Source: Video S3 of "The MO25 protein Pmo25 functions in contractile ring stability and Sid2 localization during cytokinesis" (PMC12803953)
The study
The authors make and examine mutants of Pmo25, an essential Schizosaccharomyces pombe protein already known to act in cell polarity and cell separation, and ask what it does during cytokinesis.

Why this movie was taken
It films the double mutant pmo25-2 bgs1-191. bgs1-191 (cps1-191) is a (1,3)β-glucan synthase mutation known to delay constriction of the contractile ring greatly; pmo25-2 is a temperature-sensitive mutation. A companion movie shows bgs1-191 alone. Cells were grown at 25°C, shifted to 36°C for 2 h, then filmed at about 36°C. Only Rlc1-mCherry is shown, in grey: the myosin-II regulatory light chain, marking the contractile ring. The cells also carry Wsc1-mEGFP (plasma membrane), not shown. Each frame is a maximum projection of 9 slices 0.75 µm apart; frames are 2 min apart, with the clock running from 0 to 64 min. Scale bar 5 µm. A faint vertical seam suggests two cropped fields side by side, but the paper does not say so.

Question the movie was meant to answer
How do the contractile rings in these double-mutant cells behave over about an hour at 36°C?

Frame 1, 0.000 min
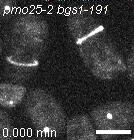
These fission yeast cells divide with a contractile ring of actin, myosin-II and associated proteins anchored beneath the plasma membrane at mid-cell; Rlc1-mCherry reports its myosin. Normally the ring assembles, matures, then constricts in roughly half an hour while glucan synthases, including Bgs1, build the septum behind it. In other work, high turgor resists the ring, and septum growth probably supplies much of the inward drive while the ring guides it [PMC8471060]. With Bgs1 impaired by bgs1-191 (cps1-191), rings form but constrict very slowly or arrest, so a ring must stay intact and anchored for a long time. Adding pmo25-2 asks whether Pmo25 is needed for that stability or for what little constriction remains.

After 2 h at 36°C, two cells hold assembled rings, seen nearly edge-on as bars about 4.5 µm long, close to full cell width, so neither has visibly constricted much. One ring is straight, compact and rich in myosin. The other is thinner, dimmer and bowed along the cell axis, which may reflect tilt, uneven anchoring or membrane bulging; one frame cannot separate these. Other cells show only diffuse cytoplasmic Rlc1, some with a compact bright spot that could be a ring remnant or a myosin aggregate. How long each ring has existed is unknown.

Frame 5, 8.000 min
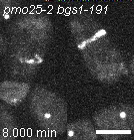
The dimmer ring is losing its integrity, and it is collapsing rather than constricting evenly. Its single bowed bar opens into two strands by 4 min, probably the near and far sides of the ring coming apart. A bright segment then slides about 2 µm in 2 min from one cell edge toward the other. By 8 min the first edge has lost its myosin and a patchy, hooked remnant about 3 µm across lies toward the opposite edge. This suggests that one arc broke or lost its membrane anchor and that tension reeled in the free end. A tilting ring could separate the strands, but would not readily explain the one-sided loss.

The brighter ring still spans about 4.5 µm, so it has not measurably constricted, but its myosin is becoming lopsided. Both edges look thicker than the middle, as expected where an edge-on ring turns along the line of sight; by 8 min, however, one edge clearly outweighs the other, although they started about equal. Uneven tension or weakened anchoring could cause this.

Bright spots in two neighbouring cells move between frames, so they are not anchored rings; they could be myosin aggregates or detached remnants. A dimmer spot at the edge of a small cell stays put.

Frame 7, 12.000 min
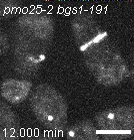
The broken ring's myosin is now condensing into a single clump at one cell edge, which is the end state expected if tension reels in an arc no longer held around the cell. The hook closes into a small knot by 10 min, and by 12 min a compact bright spot remains there, trailing a dim tail; the remnant now spans about 2.4 µm. The spot resembles those moving freely in neighbouring cells, which strengthens the idea that some of them are remnants of collapsed rings, though their origin was not filmed.

The brighter ring still spans the cell at about 4.5 µm, so it has not constricted, but its myosin keeps redistributing. The thick segment that sat at one edge at 8 and 10 min lies inward of it by 12 min, while myosin builds up at the opposite edge by 10 min and partly recedes by 12 min. Myosin clusters are probably sliding along the circumference, pulled by locally unbalanced tension. The ring remains continuous, so this is not yet a break.

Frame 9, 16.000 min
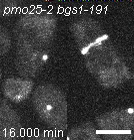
The broken ring has finished collapsing: its myosin now sits in one compact spot at the cell edge, about 12 min after the ring first opened into strands. Its tail thins and shortens by 14 min and is gone by 16 min, leaving only a faint patch, so the remaining arc was probably reeled in, though some myosin may also have dispersed. The spot barely moves, perhaps still tethered to the cortex, whereas similar spots in two other cells travel roughly 1.5 to 3 µm in these 4 min.

The brighter ring still spans about 4.5 µm, so it has not constricted, but its structure is loosening. By 14 min myosin frays toward one daughter compartment, and by 16 min the bar is bent and a thin strand splays off beside its thick segment. Bundles are probably peeling from the ring or membrane under uneven tension, although a tilt exposing the ring's far side could contribute. It remains continuous.

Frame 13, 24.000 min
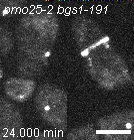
The remaining ring is putting out myosin strands from its edges while staying at full width, so its myosin is becoming less tightly held without constriction. The bend seen at 16 min was reversible: the bar is straight again by 18 min. A myosin bump then appears at one ring edge, extends by 20 min into a strand about 1 µm long beside one daughter's cortex, and grows longer and fainter by 22 min. By 24 min it is a beaded fragment separated from the ring by a gap. A second short piece now hangs off the opposite edge, toward the same daughter. Bundles are probably losing their membrane anchors and being drawn away along cortical actin, although separately assembled strands joining the ring could look similar. Such strands need not foretell collapse: a bgs1-191 ring in the companion movie extends a comparable one into one cell half and stays whole.

Meanwhile myosin gathers into a clump at the first edge, leaving the adjoining bar thinner, which suggests unbalanced tension. The ring still spans about 4.5 µm and shows no clear break. The collapsed ring's spot persists at its cell edge without rebuilding a ring.

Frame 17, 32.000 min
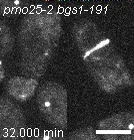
The remaining ring is repacking its myosin rather than constricting: it still spans about 4.5 µm. The beaded fragment is replaced by a spur touching the edge clump at 26 min, which thins by 28 min, while the piece at the opposite edge fades away. My earlier picture of bundles being drawn away is therefore too one-way; some were probably pulled back in, though disassembly and new strands could look similar. By 30 min the clump has moved inward, leaving a thin tip, and by 32 min that edge is narrow and slightly bent while myosin is thicker along the rest of the bar. Clusters are probably sliding along the ring under unequal tension. A faint strand about 1 µm long now lies in the same daughter, clear of the ring, so detachment may be continuing.

The collapsed ring's spot fades sharply by 32 min. Other spots stay bright, so bleaching is unlikely; its myosin is probably dispersing into the cytoplasm, and no ring has reformed.

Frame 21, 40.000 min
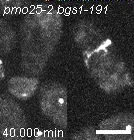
The remaining ring is now coming apart from one side, so it is following the first ring toward collapse rather than constricting. It is still a full-width bar at 34 min. By 36 min myosin at the first edge has gathered into a clump with a short tail, joined to the bar by a thin neck. The sharpest change comes by 38 min: that half of the ring frays into dim, patchy strands, while dense myosin concentrates in the opposite half. By 40 min only a thin strand links this roughly 2.5 µm mass to the first edge, where wispy myosin spreads about 2 µm along the cortex, mostly into the same daughter, and a spur leaves the mass on that side too.

Probably weakened anchoring lets bundles splay away while tension pulls other myosin toward the better-held arc. Tilt could separate the strands, but not easily explain the one-sided thinning. The first ring's spot has vanished by 36 min and no ring replaces it, consistent with dispersal.

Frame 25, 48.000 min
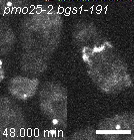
The remaining ring breaks, reconnects and is stretched thin again, so its myosin is still pulling on itself without constricting. By 42 min the thin link is lost, leaving dense myosin at the opposite edge and dim strands along the first edge's cortex. The dense mass then stretches back toward the first edge at 44 min, and by 46 min a full-width bar is restored, with a clump at the first edge. This reconnection is weak: by 48 min myosin at the first edge spreads about 2 µm along the cortex, only a very faint bridge joins it to a dense middle segment, and the opposite edge has abruptly thinned to a bent strand.

The arc I called better held has therefore weakened too, and collapse was not the one-way process I described. Probably residual actin strands or new filaments let myosin clusters recapture one another, but weak anchoring lets the next pull draw them apart. Fresh myosin recruitment or tilt could contribute. The ends remain about 4.5 µm apart, so this is fragmentation rather than clear constriction.

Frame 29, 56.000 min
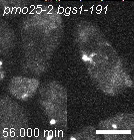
The second ring is now collapsing to one side, as the first did: its myosin is being gathered at the first edge instead of closing evenly around the cell. The fastest step comes by 50 min, when the dense middle segment merges with the first-edge clump, the strands spread along that cortex retract, and the opposite edge loses nearly all its myosin, leaving a mass about 2.6 µm long. By 52 min most of this is a compact clump with a small, nearly separate piece inward of it, and a dim patch has reappeared at the opposite edge, isolated from the rest. The inner piece forms a tail by 54 min, while the patch persists. By 56 min the tail has shortened into two prongs, the remnant spans about 2 µm, and only a faint strand marks the opposite edge.

Probably the opposite arc lost its anchorage and myosin tension reeled it in, with some myosin dispersing. Collapse thus ends at the edge that frayed first, so my "better-held arc" at 40 min did not predict its direction.

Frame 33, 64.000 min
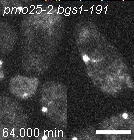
The second ring finishes collapsing into a myosin spot at the first edge, the same end state as the first ring, about 25 min after it began coming apart. Its prongs merge into a two-lobed clump about 1.7 µm long by 58 min, which tightens to about 1.3 µm by 60 min as the last myosin at the opposite edge disappears. A faint strand then extends inward at 62 min, and by 64 min it is a curved piece about 1.8 µm long beside a 1 µm spot. Residual actin may be drawing myosin back out, or new filaments may be recruiting it; either way, no ring is restored.

The bright spots in neighbouring cells still wander about 2 µm, while this one stays at its edge, probably still tethered.

Neither ring visibly constricted to closure; both fragmented and collapsed. In the companion bgs1-191 movie the rings also fail to close, but they stay whole and close to full width for 86 min. The contrast suggests that a long wait without constriction exposes a stability or anchoring defect caused by pmo25-2, though so few rings cannot prove it.

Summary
The fission yeast contractile ring must stay continuous and anchored to the plasma membrane while myosin pulls on it and septum growth helps drive it inward. Impaired Bgs1 prolongs that task. At 0 min two cells held assembled Rlc1 rings about 4.5 µm across. The dimmer ring opened into strands by 4 min, lost myosin from one edge by 8 min, and became a single cortical spot by 16 min. That spot faded sharply by 32 min and was gone by 36 min.

The brighter ring kept its full width of about 4.5 µm through 34 min, while its myosin clustered, frayed and was partly reabsorbed. One half came apart by 38 min. The ring broke by 42 min, reconnected by 46 min and was stretched to a faint bridge by 48 min. The opposite edge then lost its myosin by 50 min, and the rest gathered at the edge that had frayed first, forming a clump by 60 min. At 64 min a spot and a curved strand remained. Weak anchoring or weak cohesion under myosin tension probably explains both collapses.

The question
The movie answers it for these two cells: the rings fragmented and collapsed to one side without visibly constricting to closure. The frames at 0, 8, 12 and 16 min show this for the first ring, and those at 32, 38, 42, 46, 48, 50 and 64 min for the second. The second ring's wide span until it broke argues against slow, even constriction.

The companion bgs1-191 movie (marked "WT", probably for pmo25) points to pmo25-2 as the cause of the instability: its three fully visible rings also failed to close, but kept spans of roughly 4–5 µm for 86 min and none collapsed. Other work describes bgs1-191 (cps1-191) cells as arresting with a stable ring [PMC8471060]. However, another study found abnormal Cdc15 rings in 63% of cps1-191 cells at 32°C [PMC3419747], so bgs1-191 rings are not immune. With two rings of unknown age here and three in the control, frequency needs many cells, including pmo25-2 alone. Rlc1 cannot separate failed anchoring from failed filament crosslinking.

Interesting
1. The second ring broke, reconnected, then lost its opposite arc (42–50 min). Residual actin could let myosin clusters recapture one another. The sequence is clear, though whether the link fully parted again at 48 min is not; the mechanism is uncertain. Image actin and a membrane anchor such as Mid1 or Cdc15 with Rlc1, face-on and faster, and measure recoil after laser cuts.

2. The second ring shed myosin mostly into one daughter (24, 32, 40 min). This could reflect asymmetric cortex or signalling; in other work Pmo25 localizes to one spindle pole body. But a bgs1-191 ring in the companion movie also extended a strand into one cell half (62–70 min) and stayed whole, so the strands may not depend on pmo25-2. Confidence is low. Score many rings of both genotypes against spindle pole age and septation-signalling markers.

3. Both collapsed rings left spots that stayed at the cell edge, and the first dispersed, whereas bright spots in neighbouring cells wandered and persisted. A dimmer spot in a small cell stayed at its edge throughout, so the mobile and fixed kinds may differ in tethering. The mobile spots may be released remnants or heat-induced aggregates. The contrast in behaviour is fairly clear; their origin is unknown. Track cells from ring assembly, test for Myo2, Myp2, actin and chaperones in the spots, and depolymerize actin with latrunculin A.

